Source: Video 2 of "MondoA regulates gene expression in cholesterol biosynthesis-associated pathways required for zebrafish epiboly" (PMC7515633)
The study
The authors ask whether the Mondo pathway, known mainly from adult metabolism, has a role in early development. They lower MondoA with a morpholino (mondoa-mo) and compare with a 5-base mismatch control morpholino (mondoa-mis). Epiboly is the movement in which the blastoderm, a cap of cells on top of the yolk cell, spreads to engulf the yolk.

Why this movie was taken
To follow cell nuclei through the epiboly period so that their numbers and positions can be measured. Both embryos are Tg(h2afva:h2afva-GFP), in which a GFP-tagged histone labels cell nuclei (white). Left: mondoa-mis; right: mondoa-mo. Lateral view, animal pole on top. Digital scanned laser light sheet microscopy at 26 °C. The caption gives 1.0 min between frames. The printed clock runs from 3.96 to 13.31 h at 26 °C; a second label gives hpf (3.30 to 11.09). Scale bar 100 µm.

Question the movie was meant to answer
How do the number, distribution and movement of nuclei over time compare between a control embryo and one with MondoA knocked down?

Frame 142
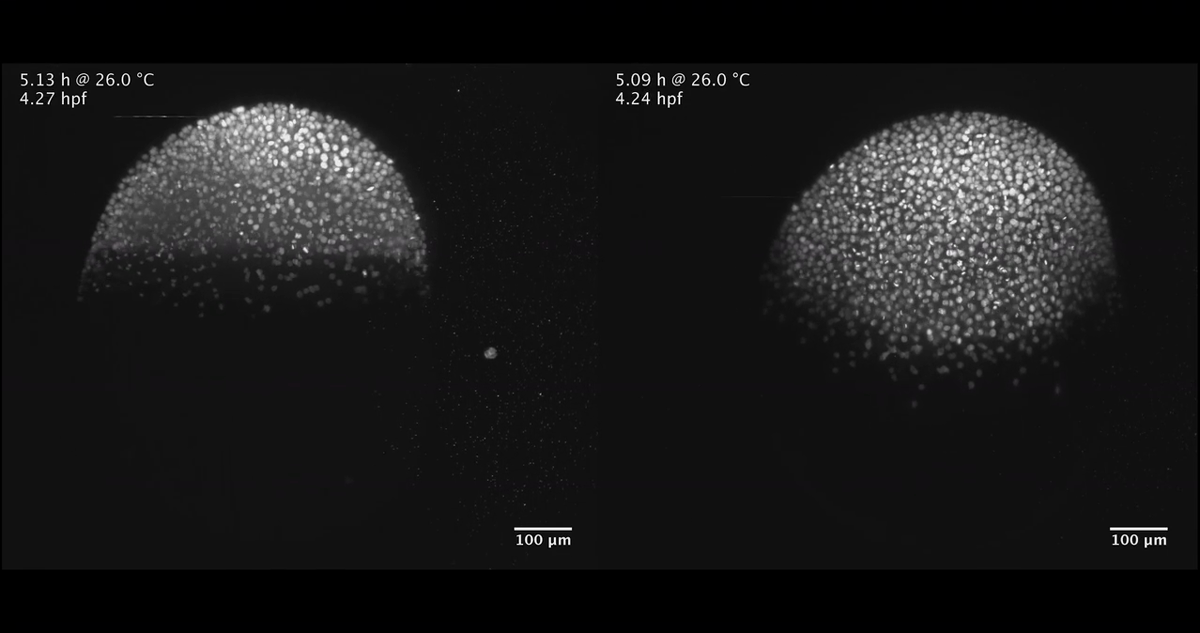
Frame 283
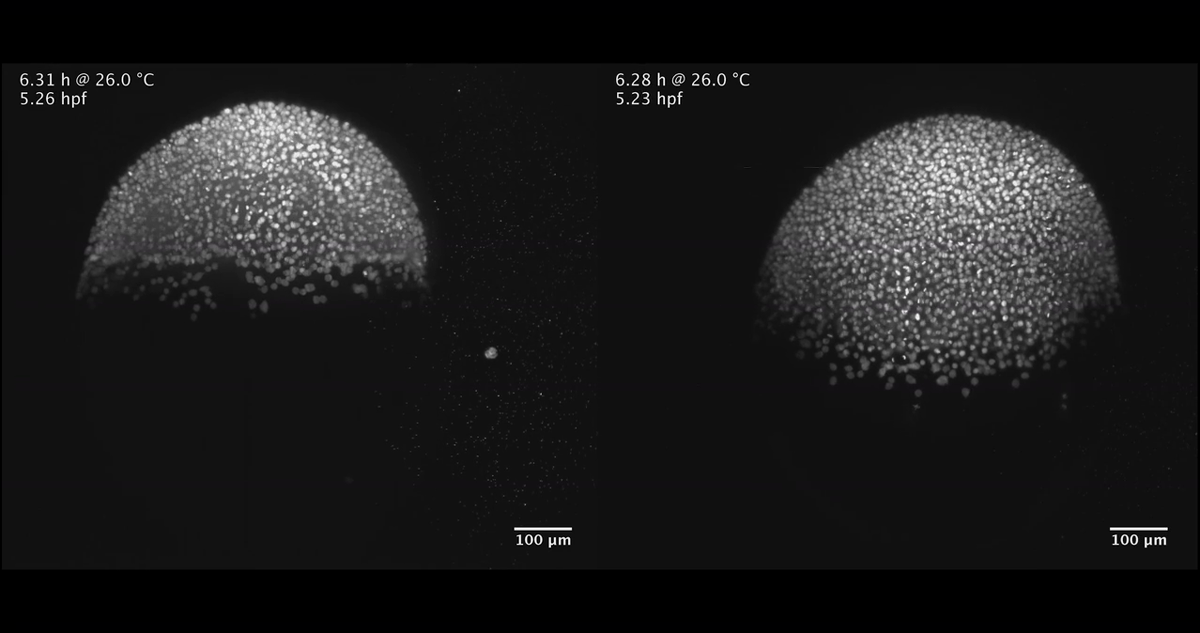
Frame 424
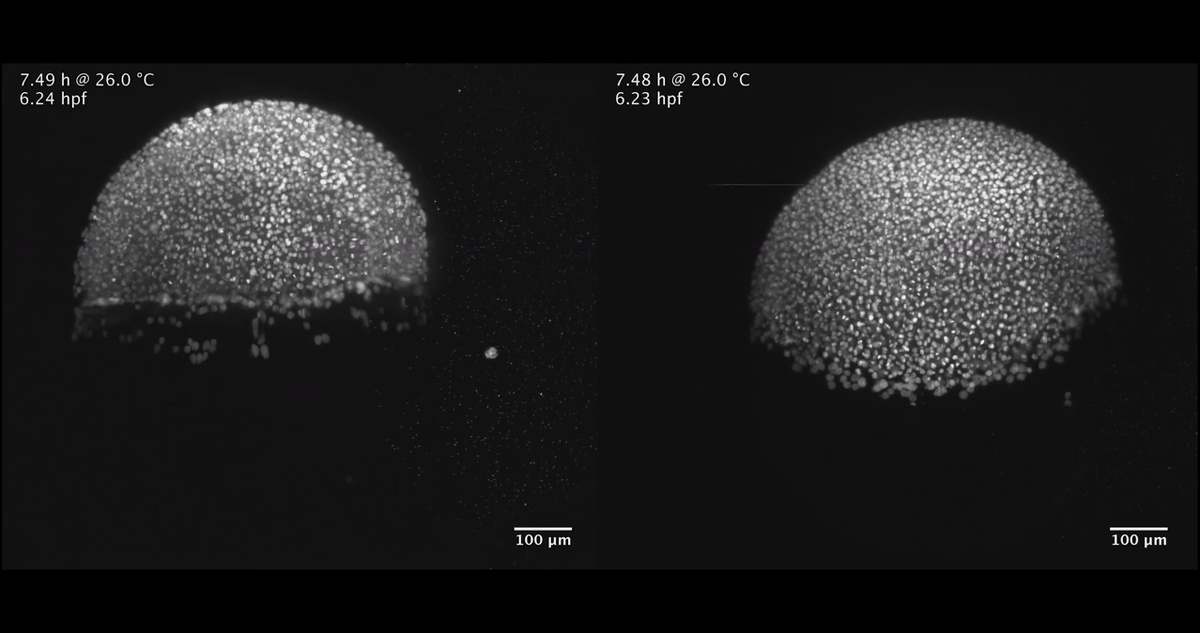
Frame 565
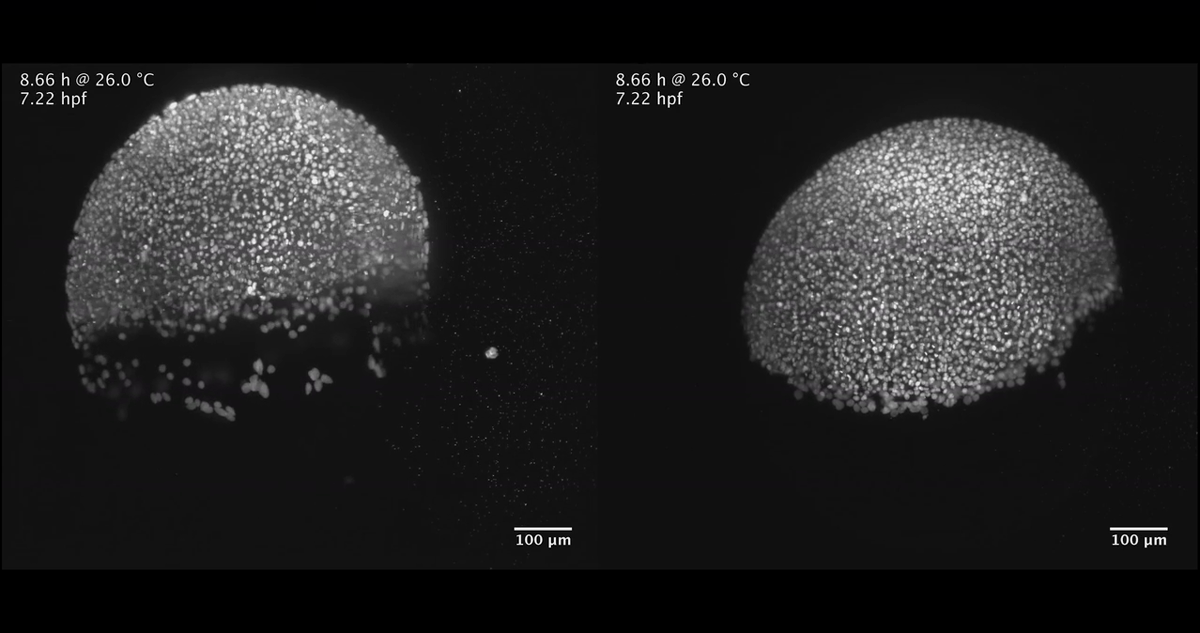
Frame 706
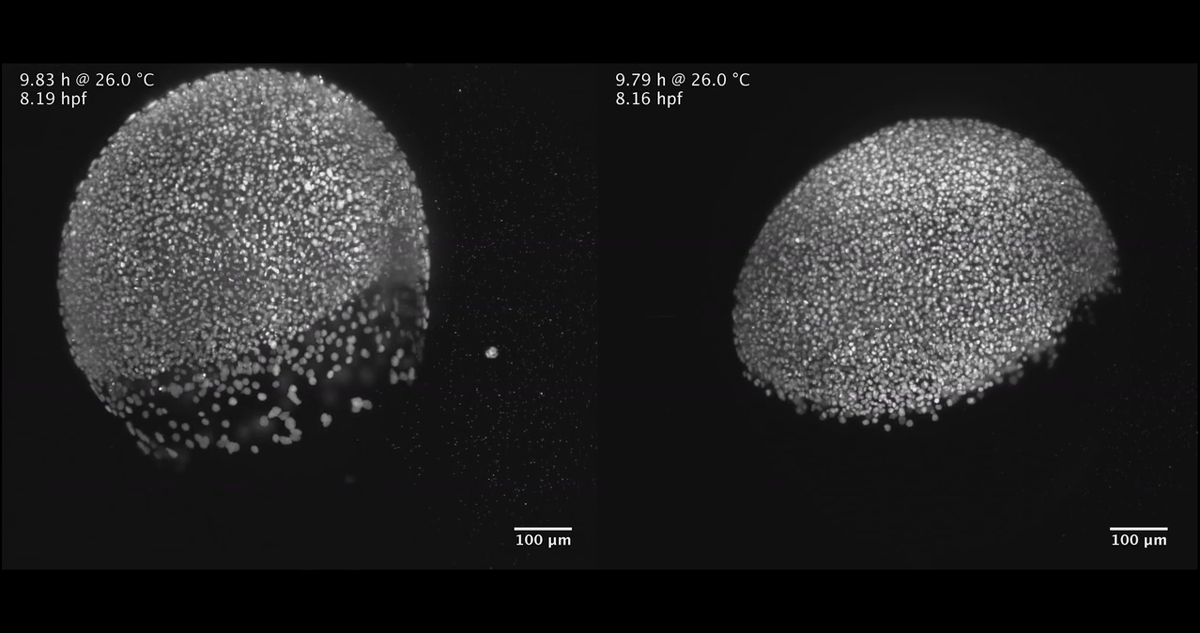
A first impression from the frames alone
Knockdown first fails in yolk-nuclear transport, while its deep cells still advance. Seen: from about 7.1 h the control's leading yolk nuclei accelerate vegetally and open a broad gap ahead of the deep cells. In the knockdown, deep cells advance a similar amount at first and cover nearly all yolk nuclei, whose front barely moves. Known: yolk-cell microtubules and the actomyosin band drive yolk nuclear and margin movement. Inference: MondoA loss first weakens the yolk cell's motor or its anchorage, and the deep-cell defect appears later. The order of failure says more than the final arrest does.

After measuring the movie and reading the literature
Yolk nuclei stall before the cell sheet
In one zebrafish embryo lacking the sugar sensor MondoA, the nuclei inside the yolk missed the run toward the bottom of the egg seen in its one control, about two hours before the spreading cell sheet fell behind, but other films and stills suggest that this is not the first fault and may not be typical.

As epiboly begins, the yolk cell carries its own nuclei toward the vegetal pole, and the deep cells follow. The first reader saw these fronts come apart differently in the control and the MondoA knockdown. In this one pair of embryos, measurement bears that out.

Nuclei ahead of the control's deep cells reach about 60 px/h (roughly 100 µm/h) between frames 385 and 449 (20 tracked), against 13 px/h in the knockdown (21 tracked). Between frames 385 and 565 the control front advances 76 px and its deep cells 18; the knockdown front 20 and its deep cells 34 (kymographs). Later knockdown speeds rest on six nuclei or fewer. Before frame 257 the knockdown nuclei were the faster ones, so the difference is a missing acceleration.

The knockdown is tilted. The authors' spherical plot of the same embryos corrects that for deep cells: knockdown cover equals or exceeds the control until about frame 650, then stalls near 0.6. Yolk nuclei are too sparse there to be tested. The other pair that shows both fronts, Video 7, looks alike at 7 hpf, with control nuclei far ahead and knockdown nuclei at the edge; the latter fan out from 8.8 hpf. It starts too late to show the order.

Some evidence goes the other way. At 7 hpf the paper's marked stills show control yolk nuclei in a narrow band, with EVL nuclei farther ahead, and a broader exposed band in the knockdown. An earlier still shows knockdown yolk nuclei breaking away from the margin. Either embryos vary or some control nuclei here are EVL, though the large touching clumps look syncytial.

The interpretation is only partly right. A yolk-layer fault is the paper's own conclusion: asters in 14 of 16 knockdown embryos and delay in 9 of 9 yolk-only knockdowns. Yolk nuclear migration is stated to need microtubules, so a missed run would be expected. That microtubules cause this stall is inferred; motor and anchorage cannot be separated. 'First' is not supported: in Video 1 doming is late well before the wild-type margin starts down.

What remains is a timed order, seen once, that I did not find in the passages and figures I opened; Fig. 3 supplement 1 was not opened. It resembles the known uncoupling of blastoderm and yolk nuclei after aplnra knockdown. The deciding test is 3D tracking of marked yolk nuclei from doming onward in many embryos, with yolk-only knockdown and pregnenolone rescue.

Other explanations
1. Delay of yolk-driven steps in general. For: the control gap also narrows before it reopens; Video 7 nuclei fan out late; doming is late, not absent. Against: cell number and internalization not clearly late (paper, Fig. 3); deep-cell cover on time. About 0.4 as a contributor.
2. Control nuclei in the gap are partly EVL. For: Fig. 4 supplement 1C marks the control's far-ahead nuclei as EVL. Against: in Video 2 many are large and in touching clumps, unlike EVL. About 0.2 that this accounts for much of the contrast.
3. Embryo-to-embryo variation in timing or gap width. For: one embryo per condition, stills disagree. Against: Video 7 agrees. About 0.3.
4. Camera angle or rolling. For: an isolated pair drifts animalward while the left margin advances. Against: untilted cover agrees for deep cells; 60 against 13 px/h is large (inference). About 0.1 as main cause.
5. Knockdown yolk nuclei move normally but hidden. Against: the visible front bounds them at +20 px. About 0.05.
These overlap and need not sum to one.

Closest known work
Nearest opened: PMC7515633 (source): same yolk-layer cause, asters, disordered yolk nuclei. Left as new: only the timed order of the two fronts, in one pair.
PMC2783034 (aplnra knockdown, opened at matching passages): failed epiboly with the blastoderm apparently disconnected from yolk nuclei, YSL requirement; different gene, order of failure not established by me.
PMC12912265 (camsap2a, opened at passages): states that yolk nuclear migration requires intact microtubules, citing Fei et al. 2019 (searched for, not found); its mutants have normal microtubules.
PMC12132318 (dachsous, opened at passages): bundled yolk microtubules, EVL-deep cell separation.
PMC3798184 (ethanol): searched within for YSN, no match.
PMC7058935 (Fak1a): abstract only; disturbed yolk nuclei.
From memory, untested: in classic microtubule depolymerisation work yolk nuclei stop while the blastoderm continues, so the pattern would be expected.

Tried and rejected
Tilt as full explanation: disfavoured for deep cells by Video 3; untested for yolk nuclei. Hidden normal yolk nuclei: disfavoured by the visible front. Repeated frames: 10 near-zero differences in the right panel, none in the left, of 562. 'Yolk-nuclear transport fails first': not upheld. Late knockdown gap in Video 2 as recovery of yolk nuclei: not accepted, identity unclear. Wild-type dome values after frame ~330 in Video 1 were discarded because the tracker lost the interface.

